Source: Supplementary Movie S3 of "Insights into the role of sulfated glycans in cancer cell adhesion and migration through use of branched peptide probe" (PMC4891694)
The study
The authors use NT4, a synthetic four-branched peptide that binds sulfated glycosaminoglycans, and test its effect on adhesion and migration of PANC-1 human pancreas adenocarcinoma cells on different supports.

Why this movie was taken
It is one of four wound healing time lapses. Cells were grown to confluence on both sides of a silicone insert, which was then removed to leave a cell-free strip about 500 µm wide. The caption gives no condition. From the movie order it is probably the assay with cells covered by Matrigel, without peptide, but this is unsure; it could be a well with NT4 (10 µM in the Matrigel assay) or one without Matrigel. Transmitted light, no fluorescent marker, single panel, 10x CytoSMART system. Matrigel assays were imaged every 7.5 min for 42 h, the others every 10 min for 22 h; the interval and length of this file are not stated. No clock or scale bar is visible in the frames supplied.

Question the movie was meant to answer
How do the cells beside the gap behave over time, and does the cell-free area change?

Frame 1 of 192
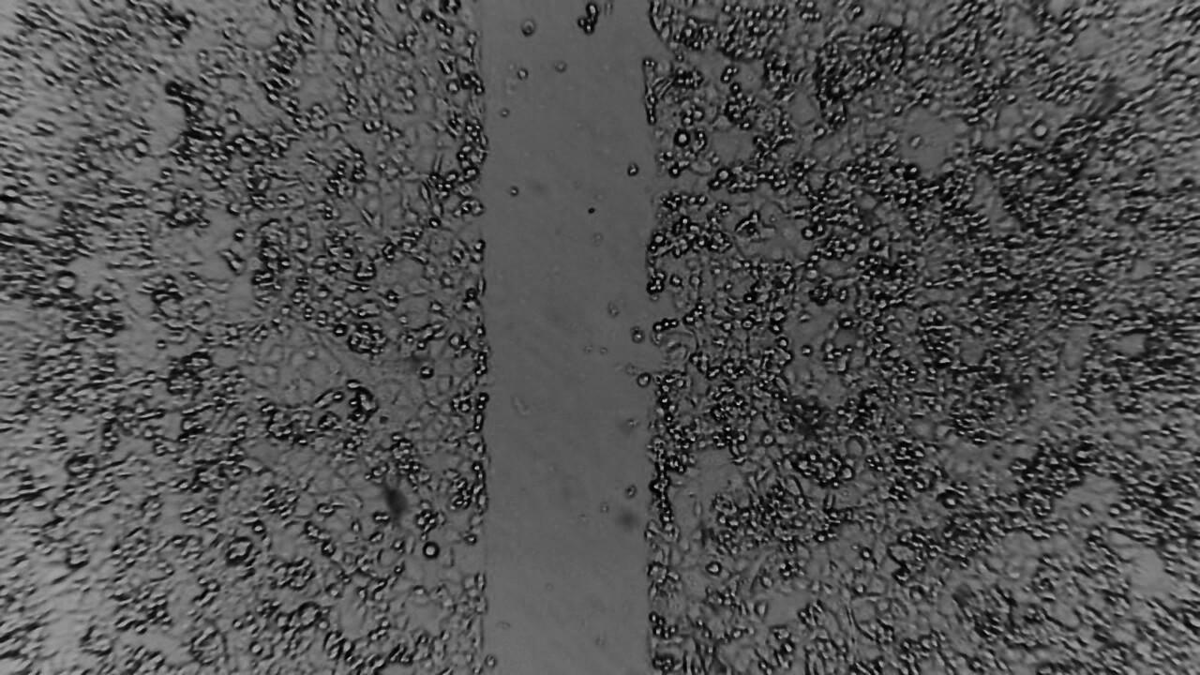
Two sheets of PANC-1 pancreatic carcinoma cells face each other across a strip of bare support that the silicone insert kept clear. Because the insert is lifted out rather than scratched, most border cells should be intact but newly without neighbours on one side. In adherent epithelial-type cells, such a free edge typically favours Rac- and Arp2/3-driven lamellipodia, which attach through integrins while actomyosin pulls the body forward. Sulfated glycosaminoglycans on proteoglycans such as syndecans help cells bind matrix proteins and growth factors. NT4 binds these chains, so the series asks whether engaging them alters migration; a Matrigel cover would add laminin-rich matrix to grip or push through. Which condition this is remains uncertain.

The system is at its starting point. Both borders still hold the straight mould of the insert, with no cell tongues extending into the gap, and only scattered small round bodies, probably loose cells or debris, lie within it. The sheets are uneven: flat, spread, low-contrast cells lie among many rounded, refractile ones, single or clustered, including along the margins. These could be weakly attached, piled up, dividing or dying cells; one frame cannot separate these. Small open patches show that confluence is incomplete. The streaked look toward the far sides is probably optical, so it should not be read as cell alignment.

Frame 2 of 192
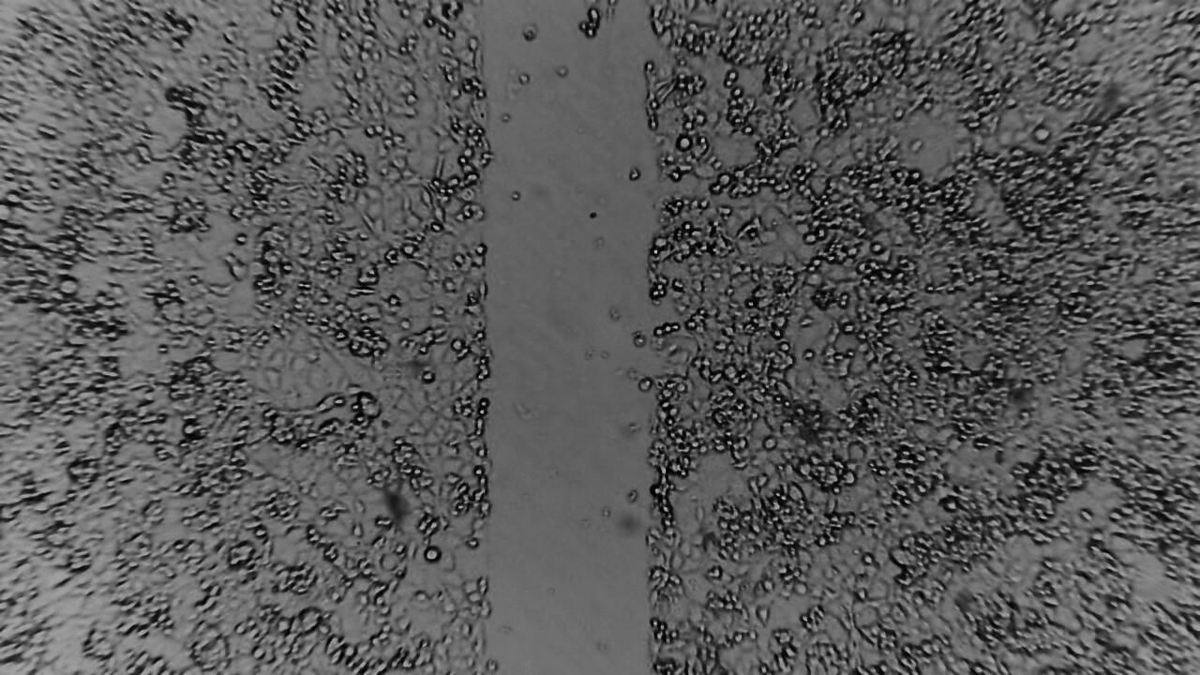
Neither sheet has begun to close the gap. The border cells stay along the insert's straight mould, with no visible lamellipodia or cell tongues, and the cell-free strip keeps its width. One interval, probably 7.5 to 10 min, is short for carcinoma cells to polarise, build new integrin adhesions and pull their bodies forward. Membrane ruffling could already have started, but it would be hard to resolve at this magnification, so this stillness says nothing yet about whether Matrigel or NT4 is present.

The rounded cells and clusters within the sheets, and the small bodies in the strip, keep almost the same arrangement; the slight common displacement is field drift, not migration. Free-floating cells would be expected to scatter independently, so most of these are probably settled, attached or held by a gel. Their persistence does not tell us whether the rounded cells are viable.

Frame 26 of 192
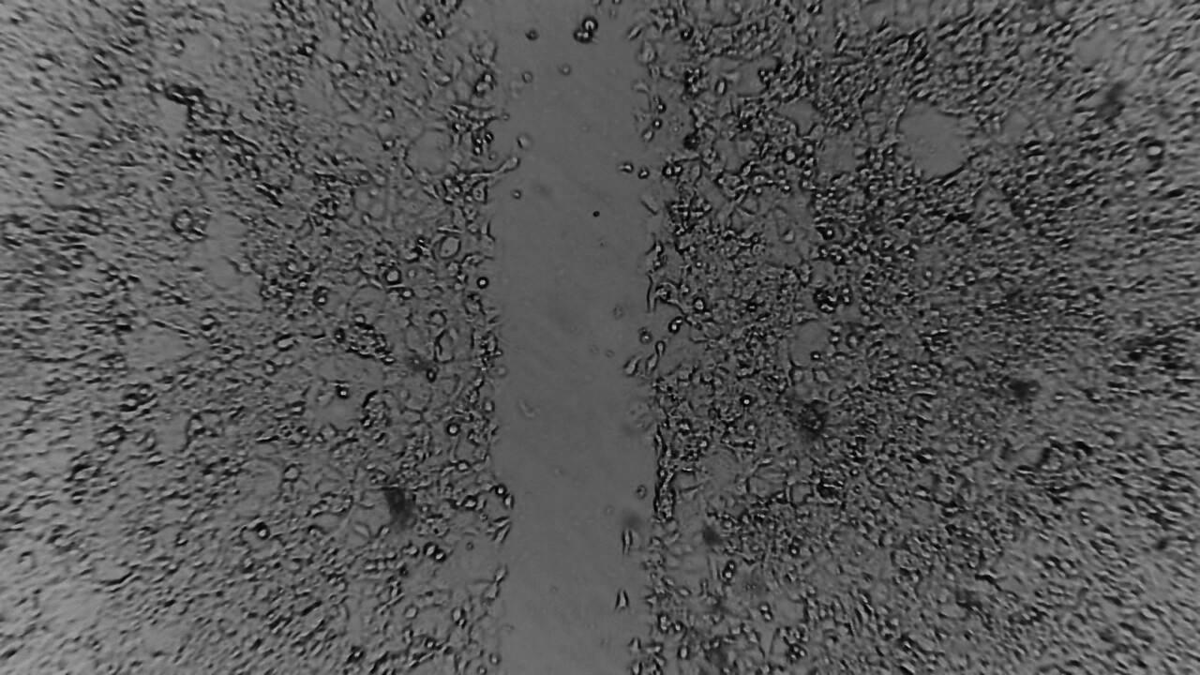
The PANC-1 cells are spreading and polarising, and both sheets have begun to creep into the gap. Within both sheets, many compact, refractile cells and clusters give way to flatter, lower-contrast cells, mostly in the first ten frames or so, perhaps 1 to 1.5 h. Integrin adhesion and actin-driven spreading are the probable basis. This suggests that many of the rounded cells were viable but not fully spread, though some cell loss or a small focus change could contribute.

At the margins, the straight mould of the insert is becoming ragged. Individual border cells elongate or turn teardrop-shaped, and a few now project into the strip, including a slender one from the left sheet. Several elongated cells also lie just off the right margin, so not all the bodies there are debris. Both borders move inward a little, so the strip is roughly a tenth narrower than at the start. After roughly 3 to 4 h at the likely intervals, this fits border cells spreading into free space before any sustained migration; matrix resistance or NT4 could also limit it, which this movie alone cannot separate.

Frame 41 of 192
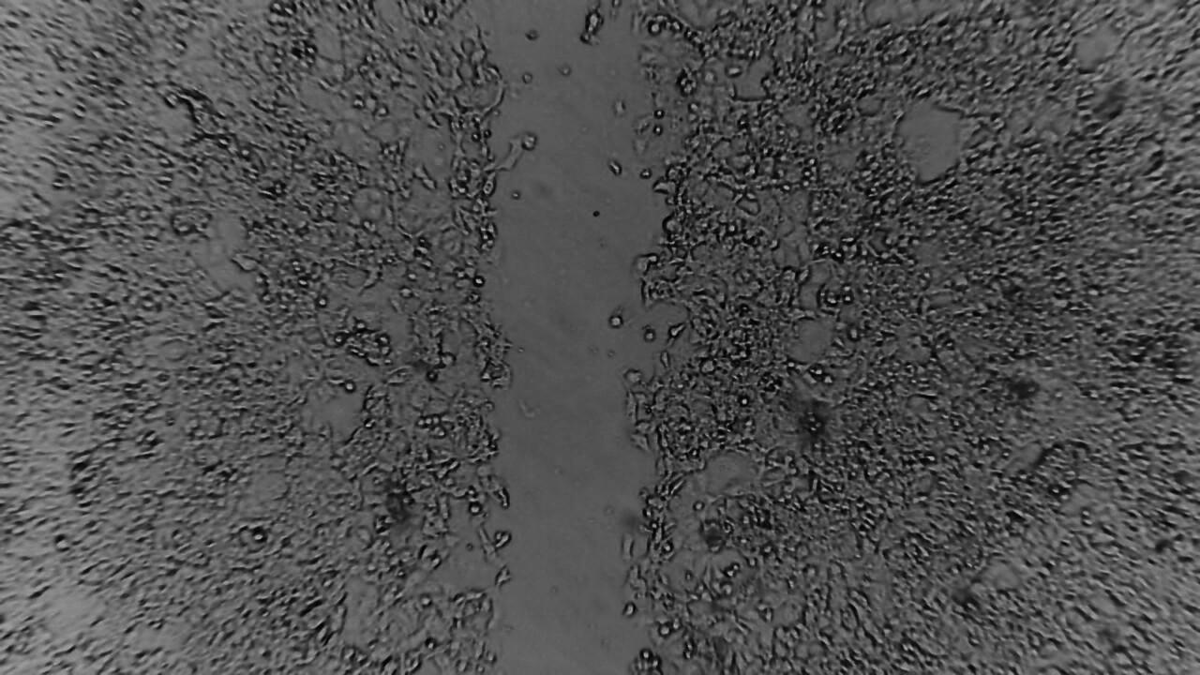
The PANC-1 sheets are rearranging more than they are closing the gap. Over this interval, about 2 to 2.5 h at the likely rates, the right border becomes scalloped: small cell groups bulge into the strip, while a neighbouring stretch of margin recedes. Advance therefore exceeds retreat only slightly, and the strip narrows by a few per cent. Border cells probably extend actin-driven protrusions while cadherin junctions and actomyosin tension pull neighbours into clusters, so the edge does not move as one front.

Off the right border, a spindle cell that had been joined to the sheet by long processes withdraws them near the end and rounds up alone in the strip. Losing its contact and adhesions together would explain this. Inside the right sheet, a cell-poor patch near the margin becomes clearer as cells around it regroup, which fits local contraction or spreading of very thin cells. The spreading I described earlier is thus not uniform.

On the left, the slender border cell lengthens early until its tip meets a rounded body lying ahead of it in the strip. From then on the two cannot be told apart, and the rounded end stays put with a flat, tethered tail behind it. The reach gained is therefore partly contact with a second cell, not travel by one.

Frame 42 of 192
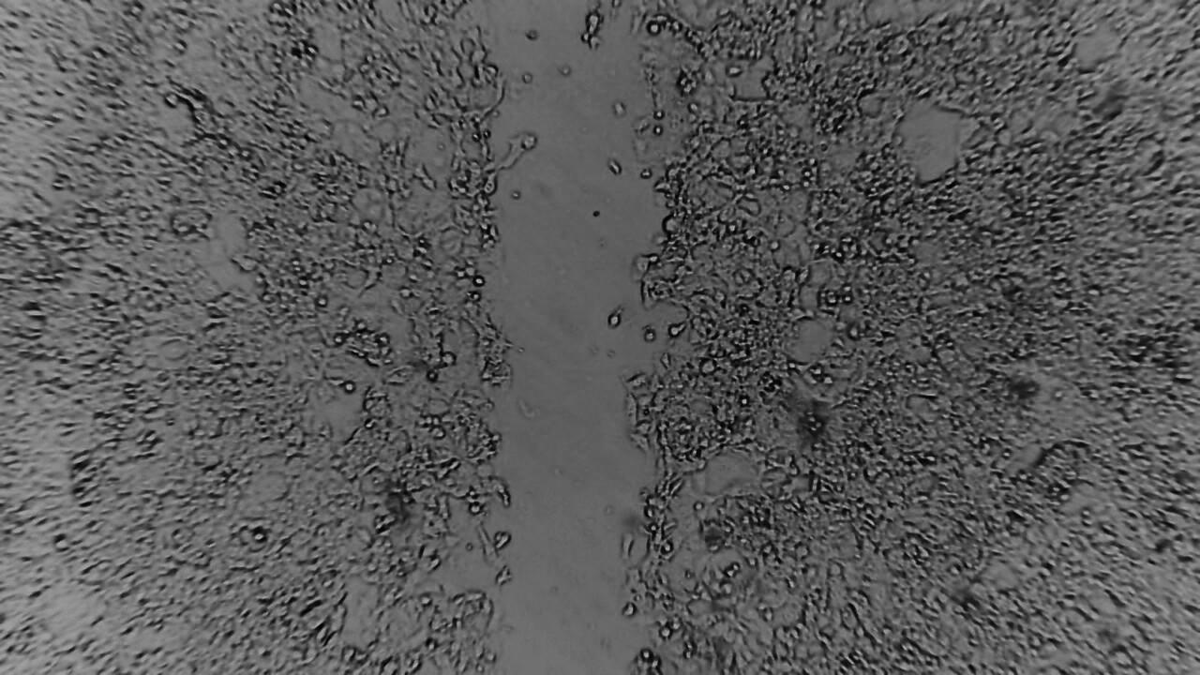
Individual PANC-1 cells change shape while both sheets hold their margins. In the bay of the right border, a nearly round isolated cell becomes teardrop-shaped, putting out a short process toward the sheet while its body stays in place. This shows that at least this body in the strip is a living, attached cell rather than debris. Actin polymerisation probably drives the process, but the cell has not yet translocated, so it could be probing its surroundings or beginning to polarise.

Just below, a rounded cell at the margin flattens into a lower, more angular outline, consistent with spreading through new integrin adhesions. A neighbouring teardrop cell instead draws its body into a rounder shape and keeps a short tail, perhaps by actomyosin contraction.

Such changes within one interval, probably 7.5 to 10 min, show that these cells can remodel quickly even though net advance is slow. The slender cell on the left gains no clear ground, and the gap stays essentially the same width.

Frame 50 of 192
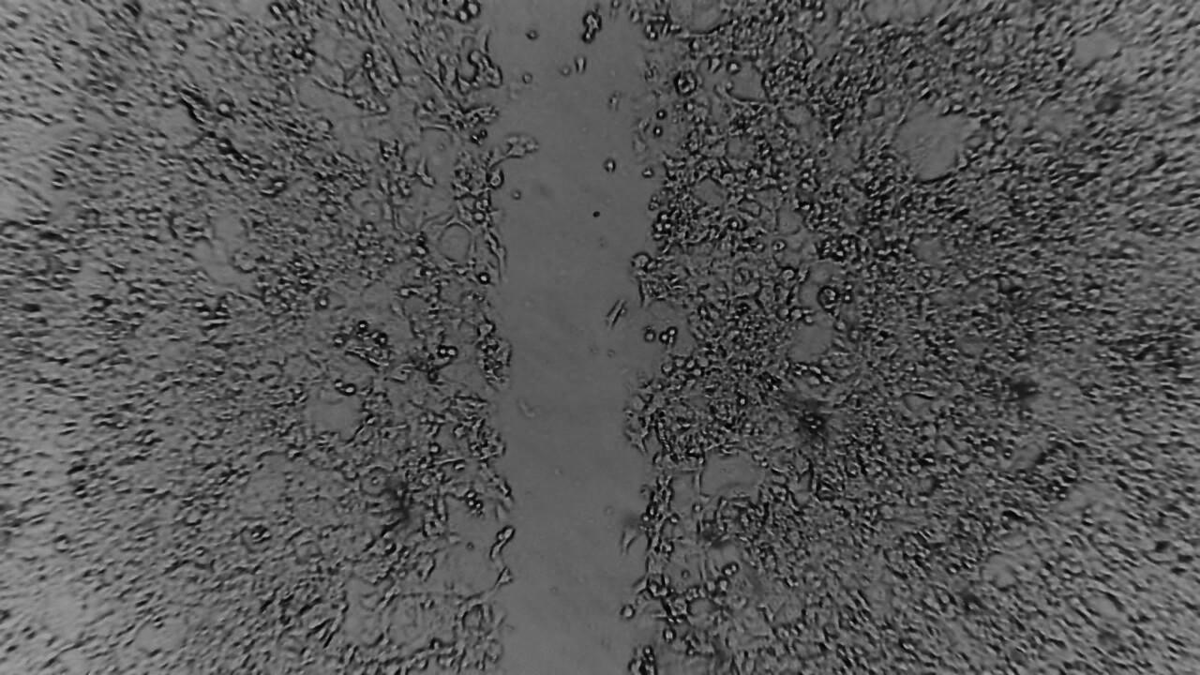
A PANC-1 cell divides in the right bay, while neither sheet makes more than slight progress. The teardrop cell that had rounded up beside the border elongates and, within one interval, becomes two touching round cells that stay together. Rounding, elongation and splitting in that order, over perhaps 30 to 50 min, is the course of mitosis and cytokinesis, though no DNA or spindle marker confirms it. Some of the refractile round cells are therefore mitotic rather than poorly attached or dying, and the rounded cells now in the bay are partly its daughters.

Just off the right border, the oval isolated cell stretches into a thin spindle without moving across the gap. Actin protrusion without a dominant front would produce this. On the left, the slender border cell becomes shorter and broader but still gains little ground, and the gap narrows only by a few per cent.

Deep in the left sheet, a refractile round cell also becomes a touching pair late in the interval. It lies among crowded neighbours in the streaked zone, so division, a neighbour alongside and breakdown of the cell are all possible. Division adds cells without by itself closing the gap.

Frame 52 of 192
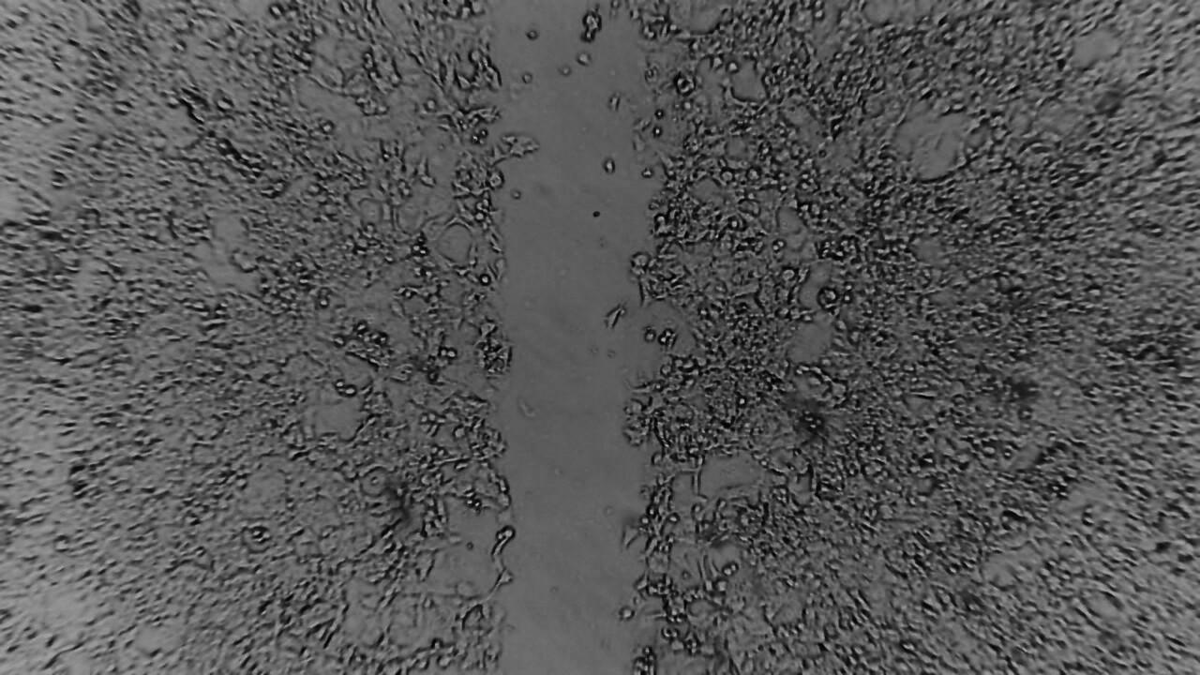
The border PANC-1 cells keep remodelling their outlines without carrying the sheets forward, and the gap stays essentially the same width. Over this interval, probably 15 to 20 min, the spindle cell off the right border becomes shorter and thicker at the end facing the gap but hardly moves. This probably reflects partial retraction by actomyosin, and it extends the earlier pattern of elongation and rounding without travel.

On the left, the broadened border cell takes on a more jagged, many-pointed outline, as if several small protrusions were competing rather than one leading edge dominating. Its tail still ties it to the sheet. Farther down that margin, a cell, a thin process and a small angular cell below stay linked in one curved strand along the edge. It may be one cell elongating parallel to the gap or several in contact.

In the right margin, a few refractile cells flatten, consistent with continued spreading. The two daughter cells in the bay stay together, so attachment and shape change still outpace migration.

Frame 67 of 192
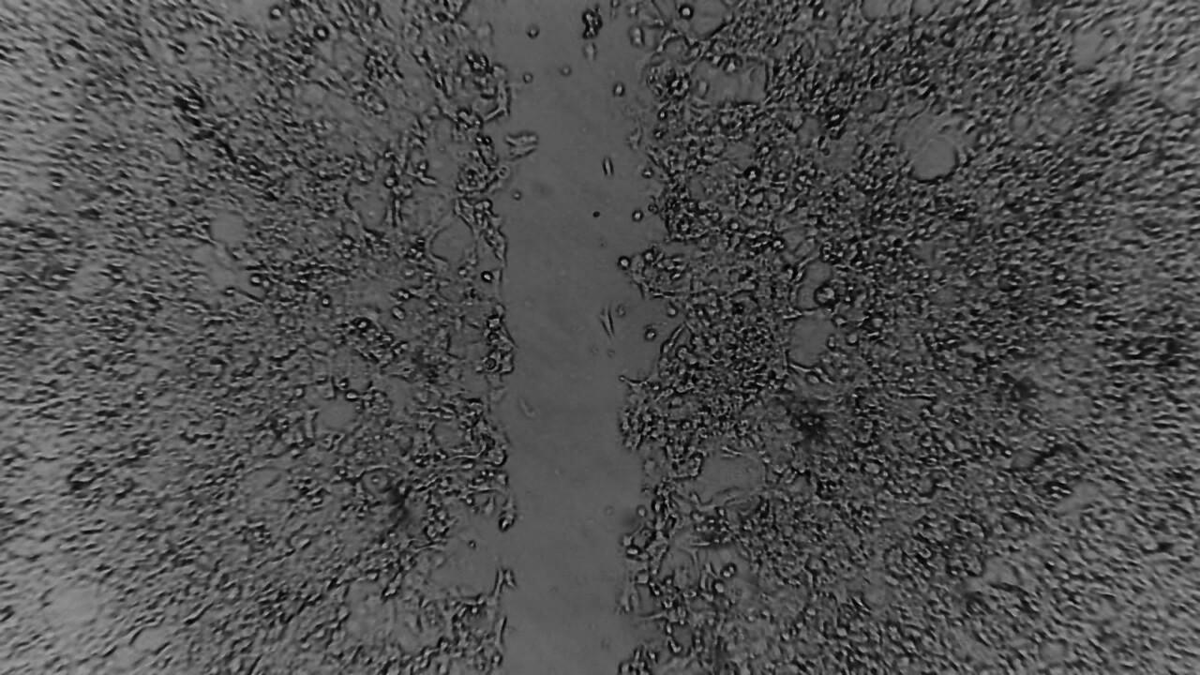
The PANC-1 sheets creep inward, unevenly, over roughly another 2 to 2.5 h at the likely rates, and the gap becomes about 5 to 7 per cent narrower. Both borders contribute, too slowly to show between neighbouring frames. On the right border, a few rounded cells now sit slightly farther into the strip, while the bay behind them stays open; the daughter cells there flatten and rejoin the margin. Near the top of that border, cells gather into a tight cluster as a neighbouring cell-poor patch becomes wider and sharper. Actomyosin tension passed through cell-cell contacts could cause this regrouping, although thin, spread cells could be hard to see there.

The jagged left border cell draws in its tail about two thirds of the way through and becomes a blunt oblong, with no clear tether left to the sheet. It has separated without travelling, so losing the rear attachment is not enough to start migration. Farther down, the strand comes apart and its freed upper part settles beside the lower cell, which favours several touching cells over one elongating cell. The spindle off the right border first contracts to a compact body, then stretches again in a different direction. It stays a single body throughout, so its two dark outlines are the edges of one cell.

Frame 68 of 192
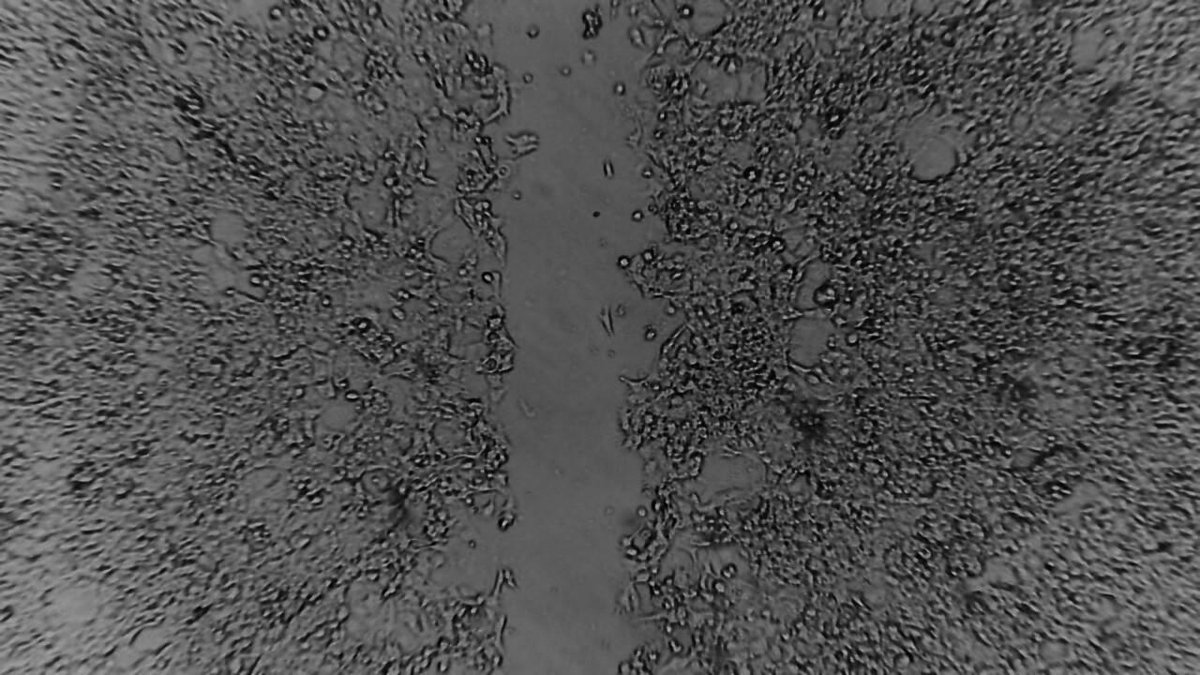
Neither PANC-1 sheet visibly advances or retreats over this single interval, probably 7.5 to 10 min. The left border cell keeps its blunt oblong outline, the rounded cell in the right bay stays in place, and the single spindle off the right border keeps its length and direction.

Deep in the left sheet, the small cell-poor patches keep their outlines and the same neighbouring cells, including a thin process beside one of them. These openings are therefore not tearing or closing quickly. Adhesion to the support and tension between cells are probably near balance at this timescale, with regrouping building up over hours. The fine texture toward the outer left side shifts, but the optical streaking there prevents reading it as cell movement. This pause does not help decide whether matrix resistance, NT4 or weak intrinsic migration limits closure.

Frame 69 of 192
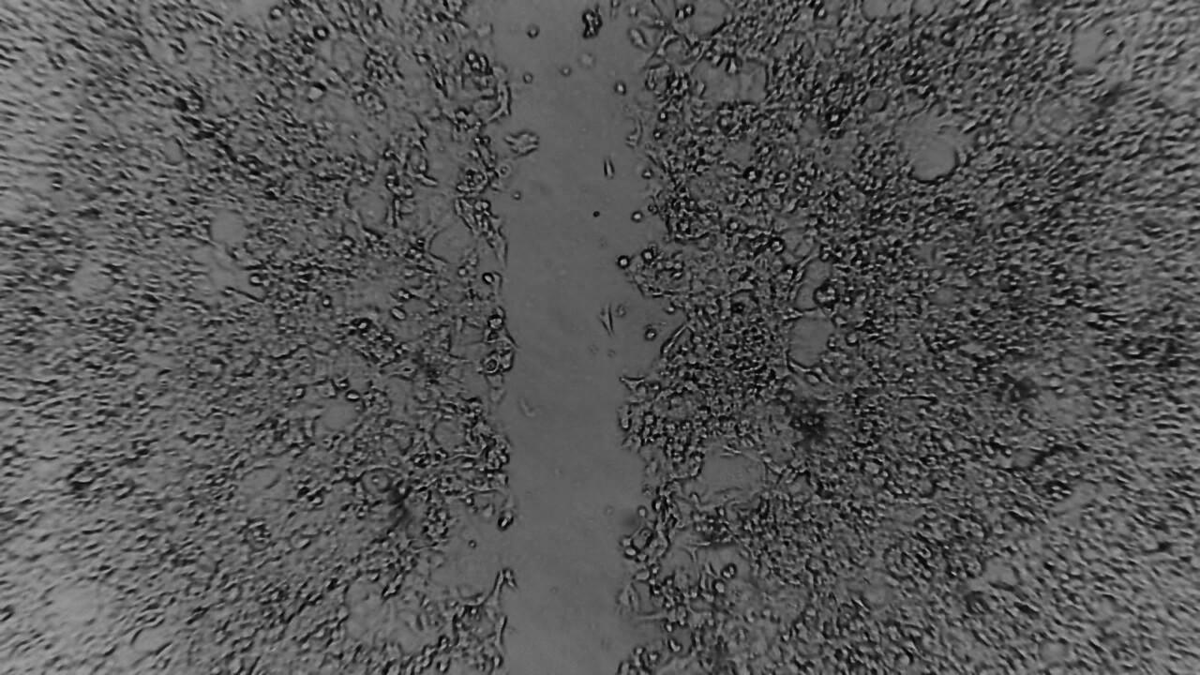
Both PANC-1 sheets remain in near balance over this single interval, probably 7.5 to 10 min, with no sustained advance into the gap. The blunt border cell on the left looks slightly more compact but stays in place, which could be a small actomyosin contraction or only a change in its refractile edge. The rounded cell in the right bay keeps its position, and the single spindle off the right border holds its shape.

Deep in the left sheet, the cell-poor patches keep their outlines and neighbours. Beside one of them, a thin process and the small cell next to it differ subtly in shape, perhaps through local protrusion and retraction, but the difference is close to frame-to-frame variation.

A second quiet interval supports regrouping that accumulates over hours rather than sudden tearing or collective movement. It does not distinguish weak intrinsic migration from restraint by matrix or NT4.

